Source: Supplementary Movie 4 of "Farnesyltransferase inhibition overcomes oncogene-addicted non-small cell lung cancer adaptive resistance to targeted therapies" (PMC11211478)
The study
The authors follow how non-small cell lung cancer cells respond over time to drugs that target their driver oncogene, using live cell-cycle imaging and single-cell RNA sequencing.

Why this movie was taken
It is one of several long recordings of EGFR-mutant lines under an EGFR inhibitor. It shows a subclone of the human line H3255 (EGFR L858R) treated with 1 µM osimertinib. Cells carry the FUCCI cell-cycle reporter: red nuclei are in G1, green in S/G2; yellow is red-green overlap (G1/S). Fluorescence is overlaid on a grey transmitted-light image. Single panel, Incucyte S3, stated as 1 image per hour, though the file has about 334 distinct frames among 1493. The printed clock runs from 0d 0h 0m to 52d 17h 24m; whether zero is exactly when drug was added is not stated. Methods say medium is changed twice a week in inhibitor experiments. Field 1.61 x 1.21 mm; scale bar 400 µm.

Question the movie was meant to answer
How do the number of cells and their cell-cycle colours change over weeks in the drug?

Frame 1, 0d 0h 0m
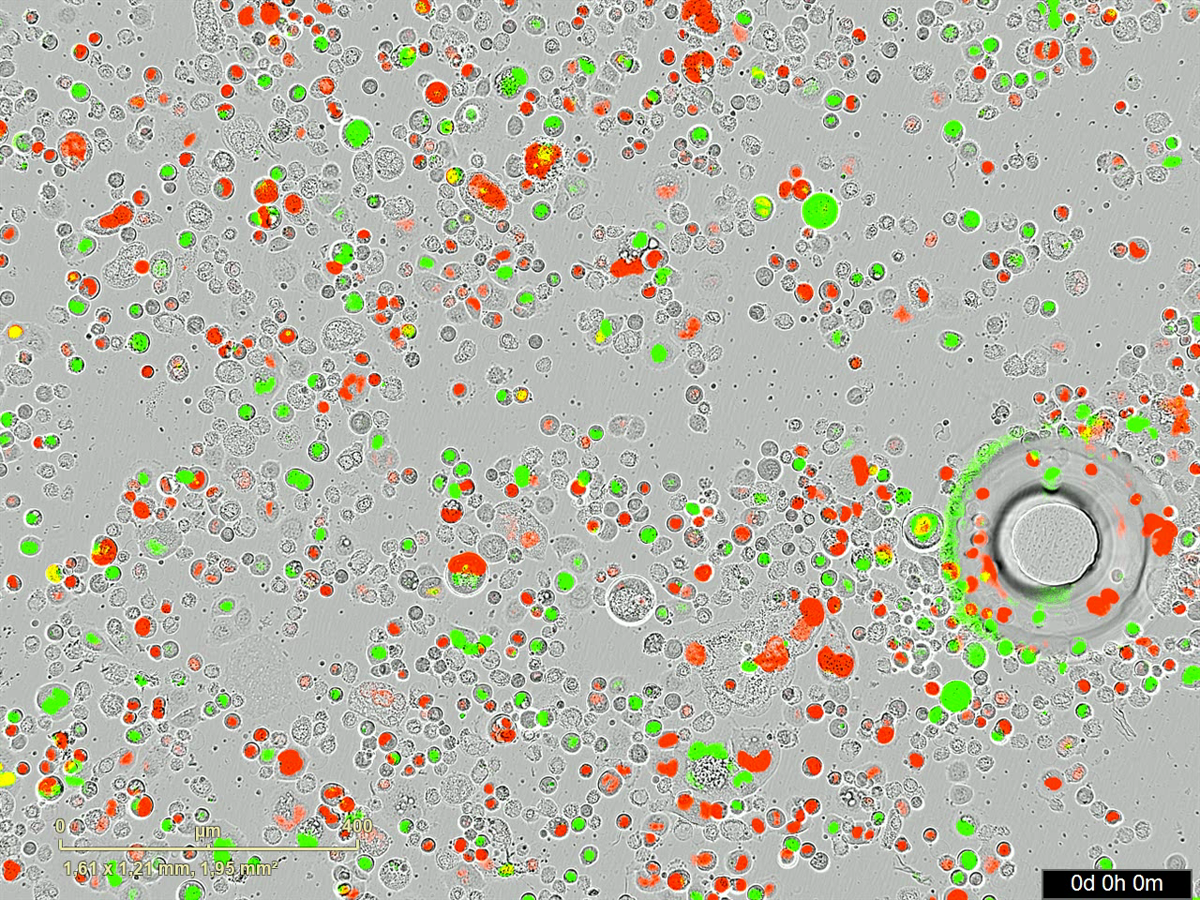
H3255 lung cancer cells depend on EGFR L858R, a mutant receptor that signals without needing normal ligand control, largely through RAS-ERK and PI3K-AKT. These pathways sustain cyclin D and restrain pro-apoptotic BIM, so the same receptor drives both G1 exit and survival. Osimertinib binds covalently in its kinase pocket. In other EGFR-mutant lines this arrests many cells in G1 and kills others, while a few persist, and some may later cycle again. FUCCI reads this out through regulated protein destruction: the G1 reporter is degraded as S phase begins, and the S/G2 reporter after mitosis.

At clock zero the population is mixed in cycle phase, with G1 and S/G2 cells both numerous and a few carrying both signals, so no uniform G1 arrest is evident. Most cells are small, round and separate, probably because they were recently seeded and have not spread, although early death or detachment would look similar. Many lack clear signal; they could be newly divided, weak expressers or dead. Scattered much larger cells, some with lobed or multiple G1-reporter-positive nuclei, are probably polyploid. Cells around the ring, likely a bubble, cannot be read reliably. One frame cannot separate cycling from stalled cells.

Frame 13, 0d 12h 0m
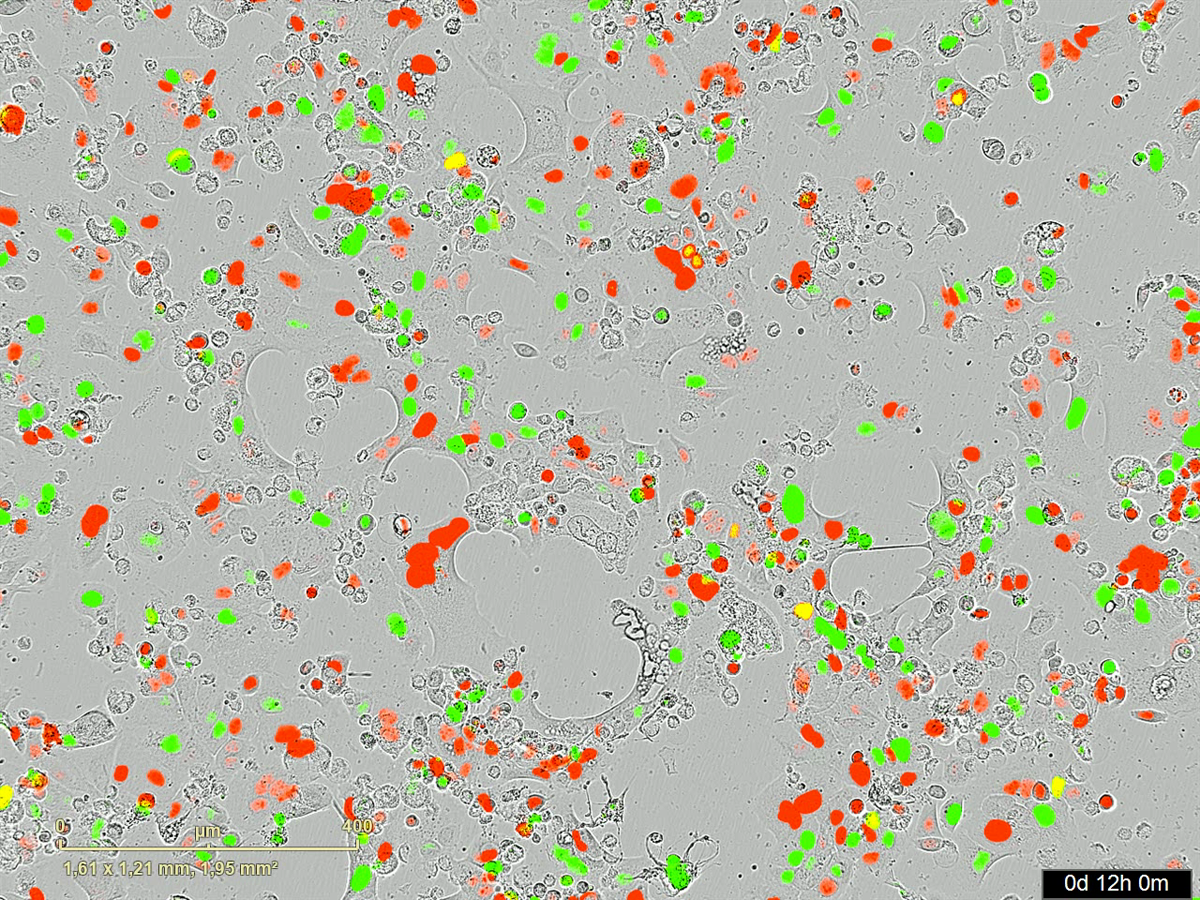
The cells are attaching and spreading, which supports the recently seeded reading of clock zero over widespread early death. Within about 3-6 h many round cells flatten, their nuclei broaden into ovals, and thin lamellae extend, presumably as integrins engage the substrate and actin pushes the edge outward. By 12 h, neighbouring cells enclose smooth gaps with concave, taut borders, one crossed by a thin strand. Near the former bubble, such a gap opens between 9 and 12 h where flat cells had been, suggesting actomyosin tension or retraction as cells gather into groups.

Many small, granular cells with weak or no reporter stay round, often clumped; these are probably dead or failing to attach.

G1 and S/G2 nuclei both remain common, so no clear G1 shift has appeared. If drug is already present, this could be lag: in other EGFR-mutant lines, cells already in S/G2 generally finish division before accumulating in G1.

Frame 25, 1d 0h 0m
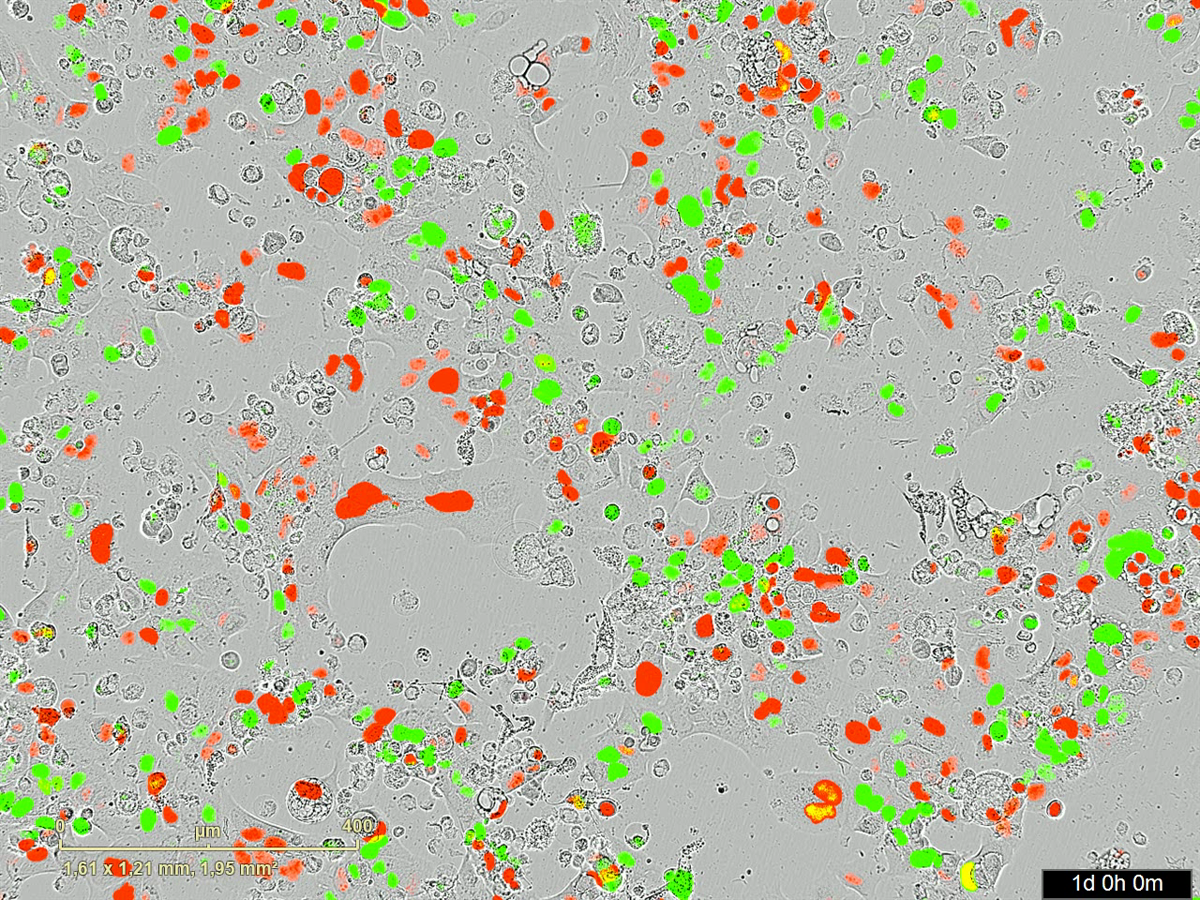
Some of the large, probably polyploid cells are now crossing from G1 into S, so at least part of the population is still cycling. A bilobed giant nucleus in the upper middle holds G1 reporter through 18 h, carries both signals at 21 h and only S/G2 reporter by 24 h. A multilobed giant near the right edge overlaps earlier, around 18 h, and another near the lower edge only at 24 h. Lobes switch together, as expected if they share cytoplasm: CDK activity presumably silences APC/C-Cdh1, stabilising the S/G2 reporter, while S-phase ligases destroy the G1 one. Whether these cells will divide or endoreplicate is unknown.

The paired giant nuclei bordering the central gap instead draw apart while staying in G1, so that separation is not mitosis.

At 15 h, one round cell shows a bar of S/G2 signal resembling a metaphase plate. Both phases remain common, so any EGFR blockade is not yet a uniform G1 block. Gaps open and close as the cells move, and some granular cells with patchy reporter are probably dying.

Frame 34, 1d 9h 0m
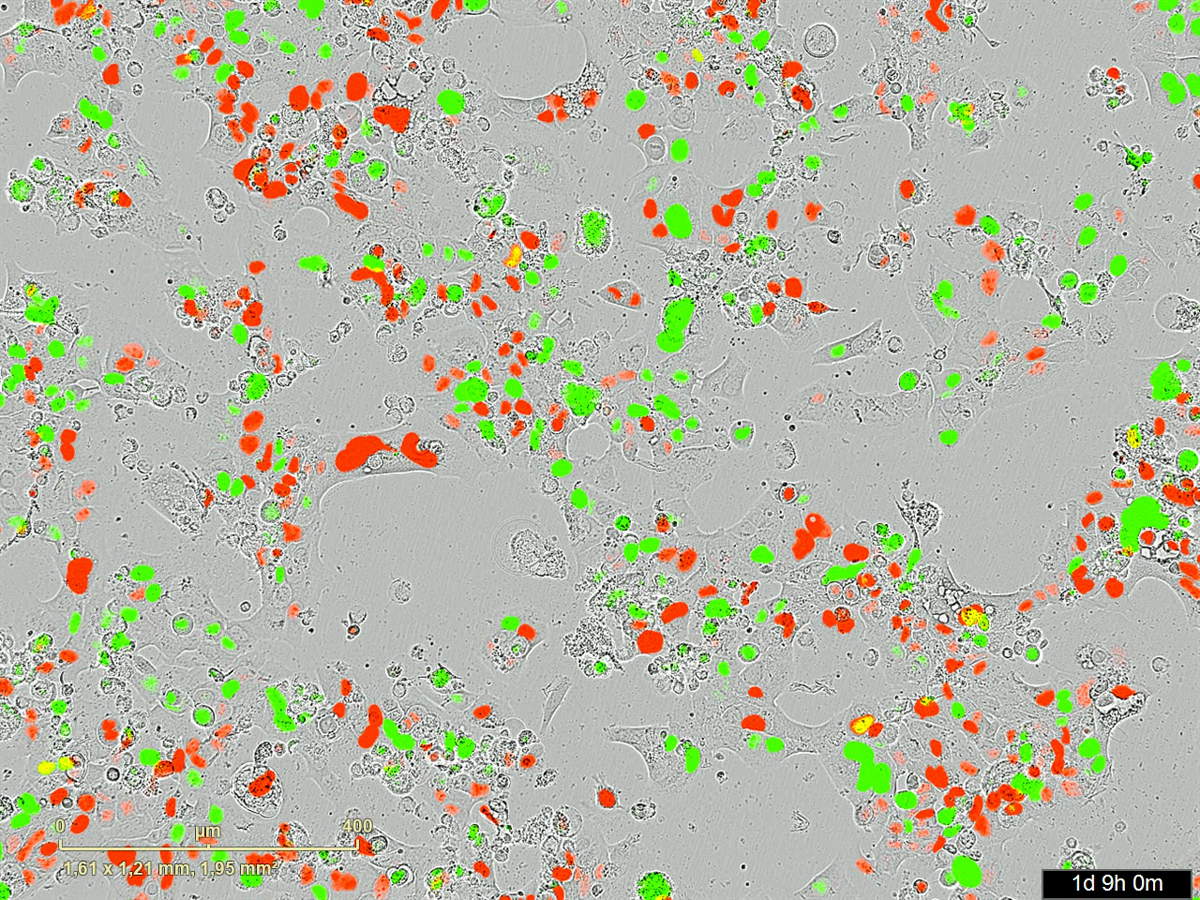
Some cells are still entering S phase 33 h into the recording, so any EGFR blockade still leaves the G1/S gate open for part of the population. A single giant nucleus above the paired giants holds G1 reporter at 24 h, carries both reporters at 27-30 h, and appears only S/G2-positive at 33 h. The lower-edge giant that overlapped at 24 h loses its G1 reporter by 30 h. The overlap therefore lasts roughly 3-6 h. These cells may have committed before EGFR signalling fell, or may need less of it. The two giants that switched earlier remain in S/G2 without dividing, too short a time to call endoreplication.

The paired giants now draw back together, still in G1, and one nucleus curls. This strengthens the non-mitotic reading and points to contractile forces pulling on the nuclei.

Cells are also gathering into denser cords, and the taut-edged gaps between them widen and merge, probably through motility, adhesion and actomyosin tension. G1 and S/G2 cells both remain common, with no obvious net loss or growth.

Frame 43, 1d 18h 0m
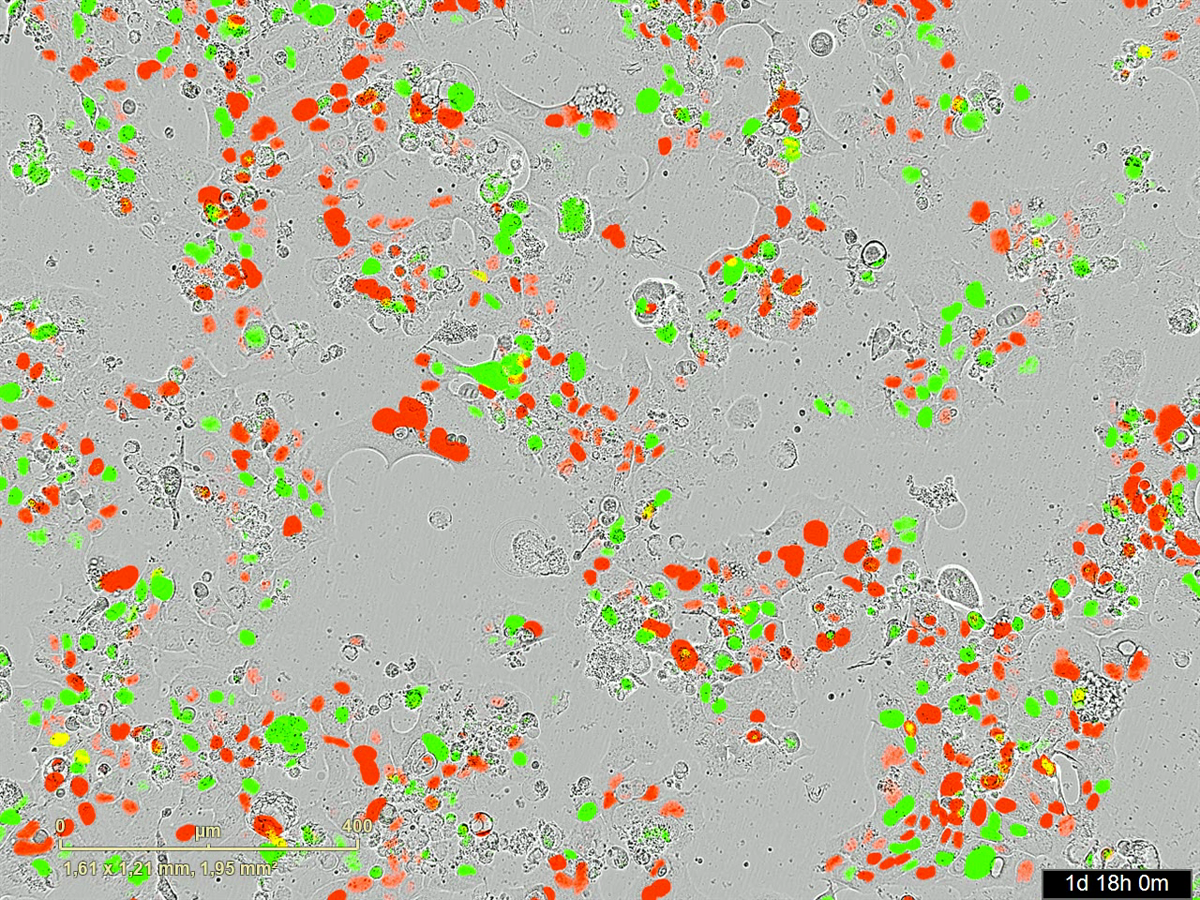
Cells that were in S/G2 are now reaching mitosis and returning to G1, so part of the population still completes the cycle and its labelled number is rising. By 42 h an unlabelled oval cell shows two parallel bars, a clear anaphase-like figure, and another similar cell lies beside a stretched S/G2 giant. The S/G2 reporter would be destroyed by APC/C at this stage.

Among the giants, the lower-edge one rounds up at 36 h and is gone by 39 h, through division or detachment. The multilobed one at the right edge is S/G2-positive at 36 h, but many G1 nuclei occupy its place by 39 h. These could be products of a multipolar division, a failed cytokinesis leaving many nuclei in one cell, or neighbours moving in. The timing fits mitotic exit better than continued endoreplication.

The paired giants stay in G1 while their nuclei deform. Countable G1 nuclei rise by about a quarter from 33 to 42 h (roughly 275 to 350), while S/G2 nuclei stay near 210. G1 therefore grows without S/G2 shrinking, as expected of dividing cells, helped by clumped nuclei separating, and not of a G1 block that drains S/G2.

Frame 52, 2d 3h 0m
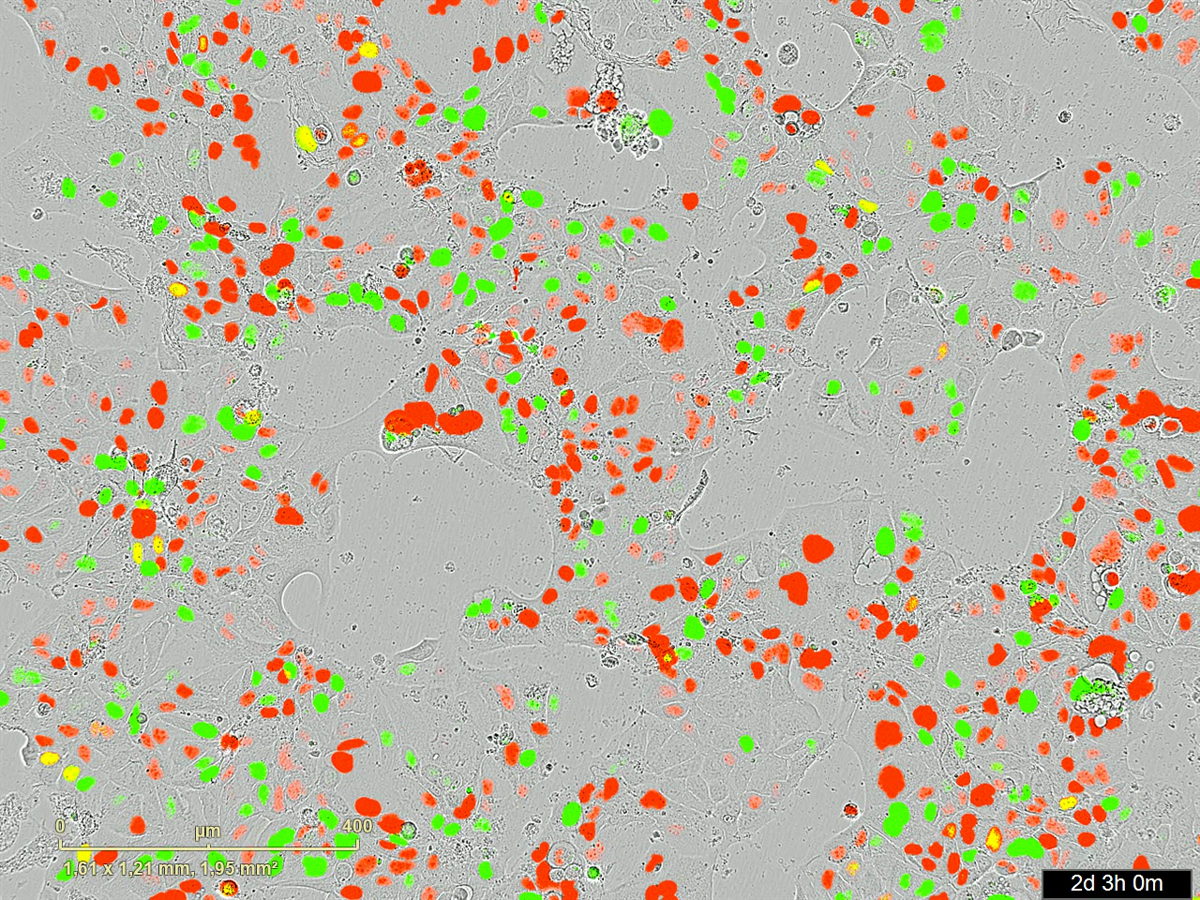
Most of the loose, granular round cells leave abruptly between 42 and 45 h, while the attached cells stay. So many cells going at once fits a medium change washing off dead or weakly attached cells better than a wave of drug killing, although neither the exchange nor any drug addition can be seen. The remaining cells then spread into broad, thin sheets that cover much of the open space by 51 h, reversing the earlier gathering into cords. Fresh serum, if supplied, could promote this spreading.

The cell cycle still runs. Beside the large G1 giants at the edge of the right-hand gap, one nucleus carries both reporters at 45 h and is S/G2-positive by 48 h. Above that gap, an S/G2 nucleus at 48 h is replaced at 51 h by a bright, rounded, unlabelled doublet, probably a division with APC/C destroying the reporter.

The paired giants remain in G1. Countable G1 nuclei climb further, from about 350 at 42 h to 430 at 51 h, while S/G2 nuclei dip only from about 210 to 180. The G1 gain exceeds the S/G2 loss, so cells leaving mitosis, newly labelled cells and the spreading of crowded nuclei explain it better than a drug-induced G1 arrest.

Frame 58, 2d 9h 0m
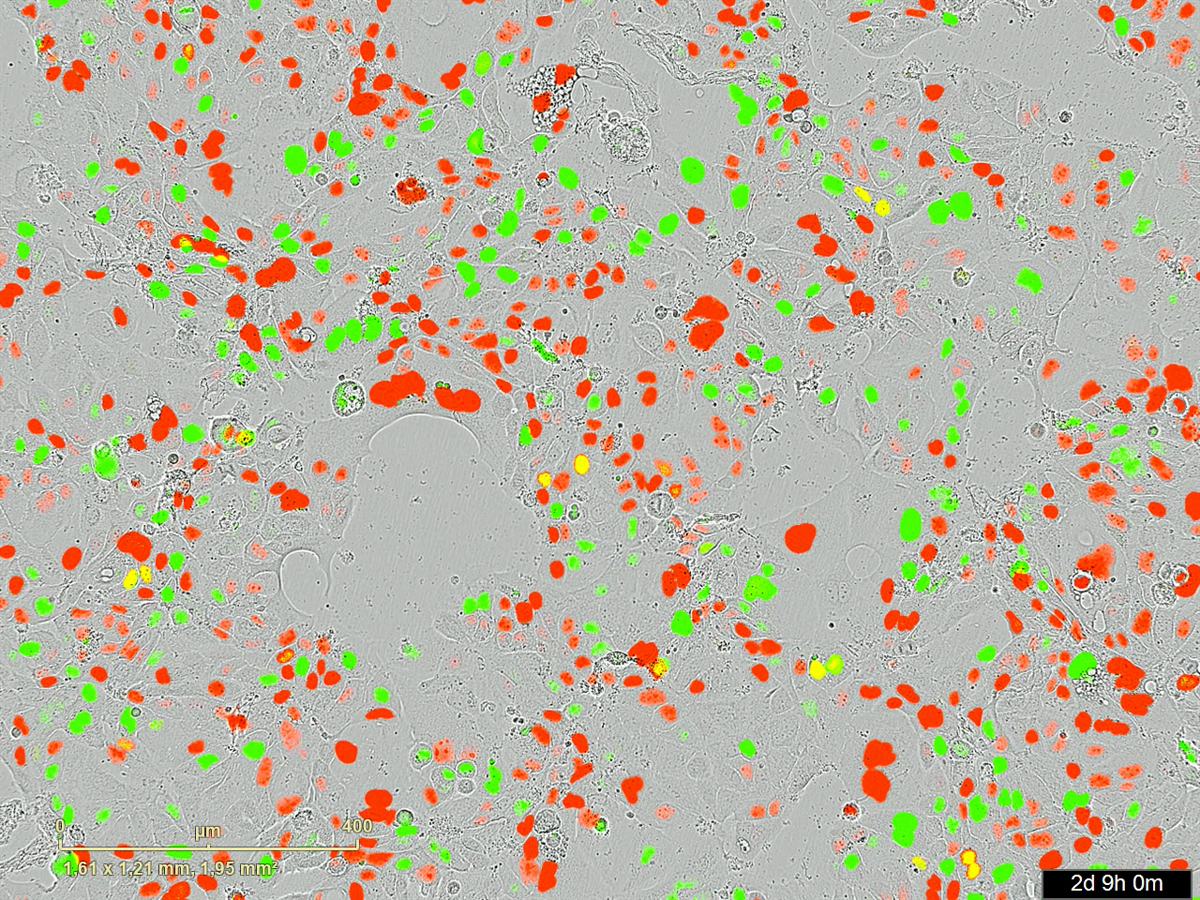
Cells are still passing from G1 into S more than two days in, now including a giant that had been waiting in G1. Of the two large nuclei beside the right-hand gap, the lower carries both reporters at 54 h and is S/G2-positive by 57 h, while its neighbour stays in G1. A paired nucleus just below also gains S/G2 reporter by 54 h but still overlaps at 57 h. Such differences between neighbours suggest each cell commits according to its own CDK activity. Beside the central gap, a rounded, unlabelled cell with a central bar at 57 h is probably in mitosis.

Some attached cells are dying. The blebbing cell near the top loses its S/G2 signal by 54 h and becomes a granular ball, probably as its membrane fails; a G1 cell above the paired giants blebs at 54 h. Neither death can be pinned on osimertinib.

Cells keep spreading, largely closing the upper gap. The mixed phases still argue against complete G1 arrest.

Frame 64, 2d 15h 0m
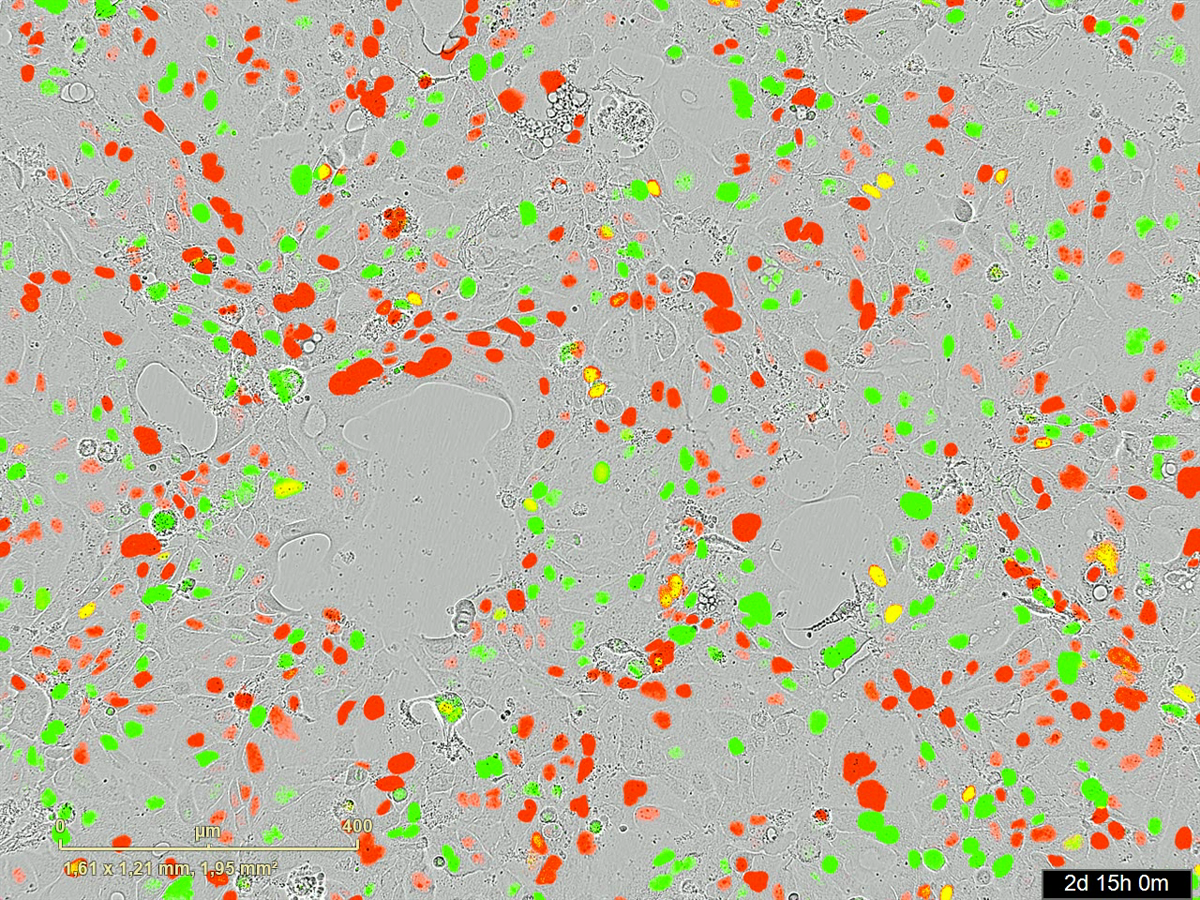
H3255 cells enter S phase in growing numbers: between 57 and 63 h countable S/G2 nuclei rise by about a fifth (roughly 200 to 240), overlapping nuclei double, and G1 nuclei fall by a similar number (about 435 to 380). The G1/S gate is thus open for much of the population about 18 h after the suspected medium change, which argues against effective EGFR blockade by now. A lobed G1 nucleus left of the central gap gains S/G2 reporter by 60 h and has nearly lost its G1 reporter by 63 h. The paired nucleus beside the right-hand gap, still overlapping at 57 h, is S/G2-positive by 60 h. Two others stay double-positive throughout, perhaps reflecting slower G1-reporter destruction.

Above the paired giants, a row of S/G2 nuclei gives way at 60 h to one large, rounded S/G2-positive body, gone by 63 h. This could be a multinucleate cell entering mitosis as its nuclear envelopes break down, then losing reporter to APC/C; death is also possible, and no daughters are identifiable.

The sheet also tears and heals: the right-hand gap reopens at 60 h and partly refills by 63 h, probably because contractility competes with lamellar advance. The blebbing G1 cell's nucleus now looks fragmented, supporting apoptosis.

